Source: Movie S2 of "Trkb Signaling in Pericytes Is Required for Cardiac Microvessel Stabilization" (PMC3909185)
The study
The authors ask what signalling by the growth factor BDNF through its receptor tyrosine kinase TrkB does in pericytes and vascular smooth muscle cells, using mutant mice and cultured human umbilical smooth muscle cells (HuSMCs).

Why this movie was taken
It is the inhibitor condition of the live-imaging experiments; a companion movie shows BDNF without inhibitor. HuSMCs on glass-bottom dishes were kept in serum-free medium overnight, pre-treated with the Trk kinase inhibitor K252a (10 nM, 45 min) and given BDNF (100 ng/ml). Imaging is time-lapse differential interference contrast (DIC), 60X objective, 37°C. There is no fluorescent marker; grey relief shows cell shape and surface texture. Single panel, with one cell filling most of the field. The methods give one image every 15 s; the file has 200 frames, but no clock or scale bar is seen in the frames supplied, and whether BDNF is added before or during the movie is not stated.

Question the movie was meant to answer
With Trk kinase inhibitor and BDNF present, does the shape, edge or surface of the cell change over time, and if so how, when and where?

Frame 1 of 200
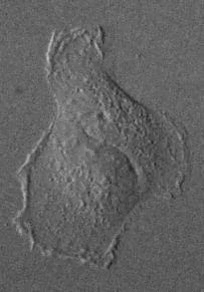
This is a single umbilical smooth muscle cell, spread on glass and held there by adhesions that its actomyosin pulls against. Normally, BDNF pairs TrkB receptors so that their kinase domains phosphorylate each other. In neurons and other cells, the resulting PI3K, PLCγ and Rac signalling can drive Arp2/3-based actin assembly, pushing out lamellipodia and folding them into ruffles. Here K252a should block the kinase step even with BDNF bound, so the experiment asks how much edge and surface remodelling persists without Trk activity. K252a also inhibits other kinases (a multi-kinase inhibitor in PMC13637837), so a quiet cell would not by itself prove TrkB dependence.

The cell is well spread and polarised into a narrow lobe, a side lobe and a broad opposite end. Raised, folded margins cap these regions, suggesting ruffles or lifted lamellae already present despite serum starvation and inhibitor. The flank between the narrow and side lobes is smooth and taut, probably spanned by contractile actin between adhesions. Granules, likely vesicles and mitochondria, fill most of the body and reach close to the side lobe's rim. A curved boundary crosses the middle; its inner side is smoother near the curve, but granules lie inside it too, so it could be a nuclear edge or a thick surface fold. A single bold granule sits just outside it in a slightly smoother patch and could be a vesicle, a vacuole or a nucleolus. One frame cannot show whether the margins are advancing, retracting or static, so this is the baseline.

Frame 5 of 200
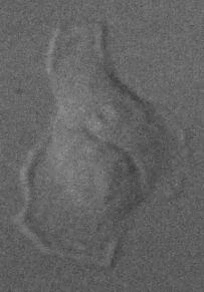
The cell keeps its spread, three-lobed shape over this interval, roughly a minute at 15 s per image, with no large protrusion or retraction. Its adhesions appear to hold the corners, but the load between them is shifting slightly: the body's texture moves about 1% of the cell's length toward the narrow lobe, the taut flank bows outward by about as much, and the edge between the broad end's corners draws in. Granules fade progressively over the five frames while the margins blur, across the whole cell at once. That fits focus drifting away from the cell better than ruffles disassembling, so the loss of texture cannot be credited to K252a.

The blur does hint at thickness: the side lobe's margin almost disappears, as expected of a thin lamella, while the flank and the curved central boundary stay visible, probably because the cell is thicker there. That boundary could still be either the nuclear edge or a thick fold. Small ruffling movements could be hidden, so whether the margins are quiet remains open.

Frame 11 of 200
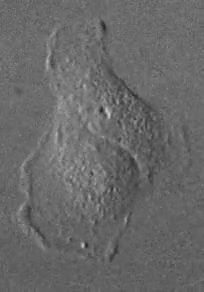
The cell remodels its margins with inhibitor present and also begins to redistribute its cytoplasm. Over about 90 s, the fold at the broad end's corner away from the side lobe thickens into a blunt ridge, and the flank-side corner of the narrow lobe gathers into a compact knob. Both look like modest ruffling: actin probably lifts or folds the thin lamella while nearby adhesions hold. Such movement could be basal, independent of TrkB, or reflect incomplete inhibition. The ridge beside the first corner softens, and the side lobe's rim fades at the end, but a slightly higher focal plane could explain both.

Granular cytoplasm meanwhile withdraws from the side lobe's rim, leaving a clearer strip of thin lamella. The body's texture shifts about another 1% of the cell's length toward the narrow lobe and the taut flank bows a little farther out. Contraction of the thick body against a margin that stays anchored is the likeliest reading, although focus changes within the interval.

Granules and folds returned together and abruptly when focus recovered, confirming that their earlier fading was not disassembly.

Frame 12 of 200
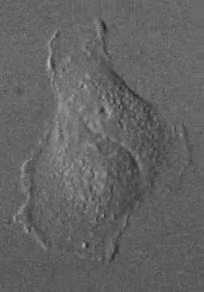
The cell keeps its footprint over this single 15 s step, so its adhesions and contractile load still appear balanced, with no burst of protrusion under K252a plus BDNF. The side lobe's thin rim comes back while the granules, including the bold one near the cell's middle, lose contrast. That pattern fits focus dropping toward the glass, not new lamella forming. It also shows that the rim stays in place where granular cytoplasm has drawn away.

At the broad end, the corner away from the side lobe now shows a crinkled margin with a small outward point. Actin is probably refolding this ruffle and pushing a fresh tip from it. The lower focal plane could slim its profile now, but its thickening had already built up over several well-focused frames, so that change was not only a focus effect. The knob on the narrow lobe persists, which supports it as a real fold.

The curved central boundary stays sharp and continues as an open line toward the narrow lobe. This leans slightly toward a surface fold, though a nucleus is not excluded.

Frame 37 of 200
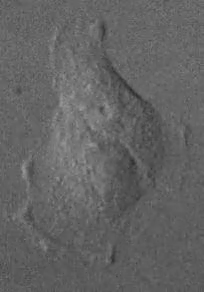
The cell pushes its edge out only briefly during these six minutes with K252a and BDNF present, and no lobe spreads. At the broad end, the corner away from the side lobe steps outward by about 2% of the cell's length after some three and a half minutes, then its fold slides back inward. This cycle fits actin assembly at the edge followed by rearward movement of the lifted membrane. The margin beside it separates into shorter pieces: a compact ridge remains on the edge opposite the side lobe, while the edge above it, toward the narrow lobe, fades. The taut flank stays in place and looks smoother and more sharply defined, which fits steady tension along a contractile edge.

The granules fade gradually over the first four minutes and only partly return. Background grain fades with them, so focus drift and heavier file compression are likelier than organelle clearance. The knob on the narrow lobe widens into a blunt pad late in the interval, while the opposite margin of that lobe fades. This may be slow local refolding of actin-supported membrane, but defocus could broaden it too.

The curved central boundary looks straighter and its visible line extends toward the base of the side lobe, but with so much texture lost this says little about whether it is a fold or a nuclear edge.

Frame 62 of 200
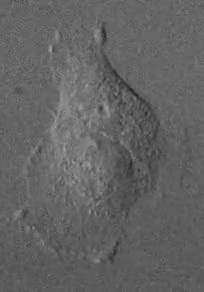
The cell keeps remodelling its margins over these six minutes despite K252a plus BDNF, in short push-and-fold-back cycles that give no lasting advance. At the broad end, the corner away from the side lobe jumps outward by about 4% of the cell's length within a minute, roughly midway through the interval. It gathers into a rounded knob, then shrinks as its fold moves back inward. The thick fold on the edge opposite the side lobe thins to a faint line, as though a raised ruffle settled into flat lamella, while the far corner's short ridge lengthens into a curved fold. Much of this happens after focus recovers, so defocus alone is an unlikely cause. Local actin assembly probably drives the push, and rearward actin flow could carry the fold back, as in the lamellipodia of other cells (PMC2535565); whether Trk activity contributes cannot be told here.

The narrow lobe's knob rounds up and its opposite margin breaks into two small beads, perhaps tips held by adhesions as the edge between them slackens or thins. The side lobe's rim thins to a faint line but keeps its place.

Granules return with focus, again arguing against organelle loss. The central boundary arches once more, so a nuclear edge remains plausible.

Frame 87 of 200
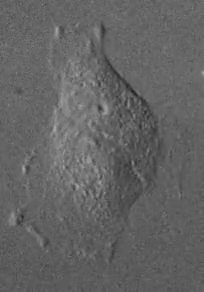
The cell is still reworking its margin in repeated local cycles over these six minutes, without lasting spread despite BDNF. The broad end's corner away from the side lobe pushes outward twice, about four minutes apart, each time gathering a knob; the first knob flattens before the second forms. On the edge opposite the side lobe, a fold re-forms slightly farther out within about two minutes and condenses into a knob. The ridge running from the corner toward the far corner becomes club-ended within about three minutes, then slims, while the far-corner fold shrinks to a short line. Actin assembly probably lifts membrane locally, with tension and adhesions limiting its travel; this could be basal or Trk-independent activity.

At the narrow lobe, the thick granular part narrows by about an eighth from the side opposite the flank, and the flank-side knob becomes a slender stalk. Contraction is probably pulling thicker cytoplasm away from an anchored tip. Along the body's edge opposite the flank, a thin bright edge begins to sharpen late in the interval.

The central arch breaks up, leaving a jagged upper part and a short line nearer the side lobe's broad-end edge; changing relief or focus along one structure could do this. The bold granule near the middle, in place since the first frame, now looks round and vacuole-like, but nothing shows that it came from a ruffle.

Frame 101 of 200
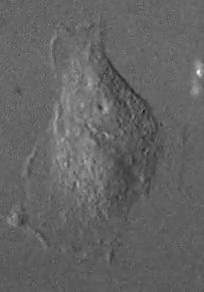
The cell raises a fold along the body's edge opposite the taut flank and keeps trading folds elsewhere over these three and a half minutes with K252a and BDNF, still without spreading. The edge that had begun to sharpen there stands as a distinct bright ridge within about a minute and persists, probably because actin lifts the membrane or a narrowing body buckles its margin.

At the narrow lobe, both tip knobs shrink within about two minutes, while a thin curved fold appears along the side opposite the taut flank. Actin-supported membrane is probably settling at the tip and lifting along the side. At the broad end, the club-ended ridge draws out into a slender curve, and the fold on the edge opposite the side lobe lengthens too, whereas the corner knob persists. Uneven timing between sites argues for local remodelling over focus alone, but not for Trk signalling.

The short line near the side lobe's broad-end edge fades within roughly two minutes, and the jagged line nearer the cell's middle becomes clearer. The jagged line lies where the upper part of the earlier curved boundary ran, so it may be the same structure with its relief changing rather than a new one. Granules crowd more distinctly beneath the taut flank, through cytoplasmic movement or a focal shift. The vacuole-like granule stays put.

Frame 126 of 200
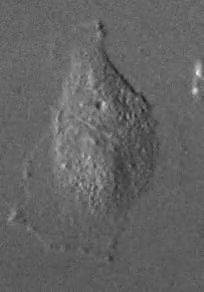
The cell still lifts folds but increasingly gathers and tenses its margin over these six minutes, without spreading under K252a plus BDNF. The ridge on the body's edge opposite the taut flank thickens by about two minutes, flattens by three, then remains only as a faint edge. At the narrow lobe, the curved fold opposite the flank fades within about three minutes. Later a new fold pushes up at the tip and gathers into a beaded stalk in line with the flank. Actomyosin is probably drawing cytoplasm away from a tip still held by adhesions, though loss of the thin rim could partly be focus. Across the side lobe's level, the thick body narrows by about 5%.

At the broad end, the fold on the edge opposite the side lobe steps slightly outward, then shortens to a small knob, and the diagonal ridge flattens. The corner away from the side lobe makes one more small outward step late in the interval. The far-corner fold beads up, then becomes a thin line ending in a compact tip, again suggesting an anchored, tensed edge. None of this separates Trk-independent activity from incomplete inhibition.

The jagged central line straightens but survives the whole interval. It is thus steadier than a quick ruffle, and a long-lived fold, an actin bundle or a nuclear edge are all possible. The vacuole-like granule stays beside it.

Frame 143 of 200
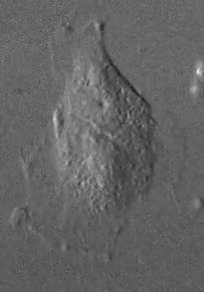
The cell raises its ridge again along the side of its body opposite the taut flank, where one had flattened a few minutes earlier. Over about four minutes, a faint edge sharpens within the first 90 s, then thickens into a bolder ridge with a shadowed inner side. Its lower part softens at the end. Granule contrast stays fairly steady, so focus alone is unlikely; actin probably lifts membrane here, though a contracting edge could also buckle.

At the narrow lobe, the tip briefly shows a fine extension, then shortens into a blunt knob on a smoother stalk, while a second small knob forms at the opposite corner. The small step where the flank meets the side lobe smooths out, consistent with continued tension. The broad end's corner fold opens into a rounded loop, and wispy folds reappear above it, but this corner now only drifts inward.

The thick body narrows by a few per cent at both the narrow lobe and the side lobe's level, while its relief deepens. This suggests that it is contracting and rounding up behind a margin whose thin traces stay where they were. The central line becomes more continuous and forks at one end; the vacuole-like granule beside it dims. Local folding without spreading therefore continues with K252a and BDNF present.

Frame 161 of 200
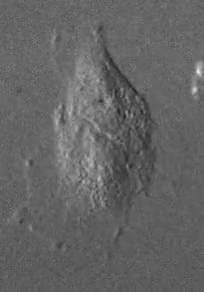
The cell keeps lifting folds at a few sites over these four and a half minutes, with K252a and BDNF present and no spreading. The ridge opposite the taut flank flattens within about 90 s, then its upper part lifts again as a shorter, thicker fold by about four minutes. Re-lifting at one site suggests repeated local actin assembly, or buckling of an edge on persistent adhesions.

At the broad end, the wisps on the edge opposite the side lobe condense into one compact knob, and the rounded loop at the next corner shrinks while sliding slowly inward, without a fresh outward step. The farthest corner tip fades by about three minutes, while a short ridge closer to the cell body thickens. Contraction may be drawing in this thin margin, but slightly higher focus could hide a flat edge still in place. The narrow lobe's tip knob also shrinks late, as its opposite corner re-forms a knob that lengthens into a curved fold.

The thick body narrows by about 3% more at the level of the side lobe. The central line survives all this, so it is not part of the ruffling. None of this separates Trk-independent activity from incomplete inhibition.

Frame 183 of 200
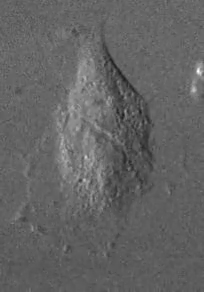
The cell flattens several marginal folds and gathers others over these five and a half minutes, still without spreading under K252a plus BDNF. At the narrow lobe, the curved fold opposite the taut flank breaks up within about three minutes and a compact knob forms nearer the tip, while the flank-side knob thins to a faint stalk. At the broad end, the compact knob draws out into a fine line, and the short ridge nearer the body breaks into small beads. Actin-supported folds are probably settling while adhesions hold the edge under tension.

The ridge opposite the flank rises weakly midway and then flattens, which supports repeated lifting at one site. The thick body narrows by about 5% at the level of the side lobe and its relief steepens, probably because actomyosin is drawing it together and raising it, while the thin outer traces hardly move.

The central line grows faint midway, then returns longer and reaches toward the side lobe's base, so its position persists while its relief or focus changes. None of this reveals how much Trk activity remains.

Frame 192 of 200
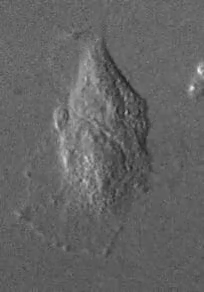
The cell lifts its most distinct fold in some time, on the side opposite the taut flank, where a ridge has already risen and flattened repeatedly. A short upright edge appears within about 30 s and thickens over the next minute. In the following 30 s it rounds into a loop enclosing a ring-like centre, while the margin just toward the broad end also rises into a ridge. The ridge came first, so a ruffle curling into a cup, driven by local actin assembly, is likelier than a pressure-driven bleb, though a late bleb remains possible. Cup-shaped ruffles can close into macropinosomes, but no closure or uptake is visible.

At the narrow lobe, the thin stalk continuing the flank fades, perhaps as its tip pulls back, although a focal shift may contribute. The central line now reaches toward the new fold while its middle holds position. Under K252a plus BDNF, ruffling can therefore still be vigorous locally, without wider spreading.

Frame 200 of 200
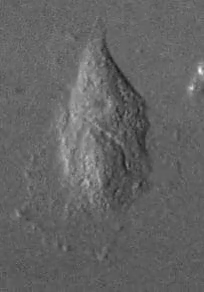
The cell takes down the cup-like fold it had just raised opposite the taut flank. The loop's rim weakens within about 45 s, its enclosed centre then shrinks, and by two minutes only a faint trace remains, while the ridge beside it also softens. Actin support is probably disassembling so that membrane settles into the lamella. A retracting bleb could take similar time (1–2 min; PMC4632591), and no vacuole moving inward shows macropinocytic uptake. A focal shift may contribute, since the central line sharpens as the loop fades, but granules remain resolved and the loop shrinks in steps.

At the broad end, the line at the far corner shortens to a small V-shaped tip. At the narrow lobe, a faint stalk reappears in line with the flank, so its earlier fading need not have been retraction.

Across roughly 50 minutes with K252a and BDNF, this cell folds its margin locally and reversibly without sustained spreading, and its thick body slowly contracts. The body is about a quarter narrower at the side lobe's level than in the early minutes and two-fifths narrower in the narrow lobe, with deeper relief, while thin traces mark the old margin. Inhibition evidently leaves some remodelling and contractility, but how much Trk activity normally adds requires the uninhibited companion movie.

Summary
A spread smooth muscle cell balances actin-driven edge protrusion against actomyosin pull on its adhesions. In other cells, receptor tyrosine kinases tilt this balance toward ruffling through PI3K and Rac. This cell, under K252a and BDNF, starts with bold folds around all three lobes, already present at the first frame. Within the first 3 min, granular cytoplasm begins to leave the side lobe's rim. The broad end's corner away from the side lobe then works in cycles: it steps out by a few per cent of the cell's length, and its fold slides back inward over minutes. These steps recur every few minutes until about 30 min, after which the corner only drifts inward. Meanwhile the thick body contracts steadily. From about 5 to 50 min it narrows by about a quarter at the side lobe's level and two-fifths in the narrow lobe, and its relief deepens into a teardrop. Thin traces of the old margin persist in DIC, so a flat lamella or retraction remnants may remain. The taut flank bows outward in the first few minutes, then keeps its place near the narrow lobe while its side-lobe end draws in. Folding on the opposite side of the body rises from about 21 min, flares last at about 48 min, and subsides by 50 min. No lobe spreads steadily.

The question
Shape, edge and surface all change with inhibitor and BDNF present. Marginal relief roughly halves at the broad end, the side lobe and the narrow lobe's side opposite the flank, while granules stay sharp late on, so general defocus does not explain it; thin edges could still lie outside the focal plane. The thick body narrows almost continuously. Local ruffling is not abolished. In the BDNF companion, a different-looking cell puts out many rounded, bleb-like knobs at both ends within about 5 min (frames 19–24, if at the same interval), then around nearly its whole perimeter, and still carries them at its last frame. No comparable burst occurs here. That contrast fits a Trk contribution, but one cell per condition, no pre-BDNF baseline and K252a's action on other kinases (PMC13637837) cannot establish it.

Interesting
First, folds rise at one site opposite the flank in several episodes (about frames 85–112, 128–146, 156–161 and 184–196), the last a cup-like loop. This could be a local actin-assembly hotspot attempting macropinocytosis, or a contracting edge that buckles; the recurrence is fairly certain, uptake is not seen. Imaging labelled actin with fluorescent dextran, with and without an Arp2/3 inhibitor, would test it.

Second, the body contracts while the outward steps at the broad end die away. This suggests tension gaining over protrusion against lasting adhesions, with moderate confidence. It is notable because K252a may also inhibit myosin light chain kinase; in serum-stimulated human arterial smooth muscle cells, Rho kinase and ZIP kinase rather than that enzyme regulate myosin phosphorylation (PMC6910671). Paxillin imaging, interference reflection and a Rho kinase inhibitor would distinguish retraction from an unseen lamella.

Third, the curved central boundary of the first frame and the line crossing the body at the end are probably one long-lived structure, parts of which fade and return as the body contracts. It could be a nuclear edge, a surface fold or an actin bundle; confidence is low. The smoother patch and bold granule beside it make a nucleus with a nucleolus one option. Nuclear, membrane and actin labels in z-stacks would decide.

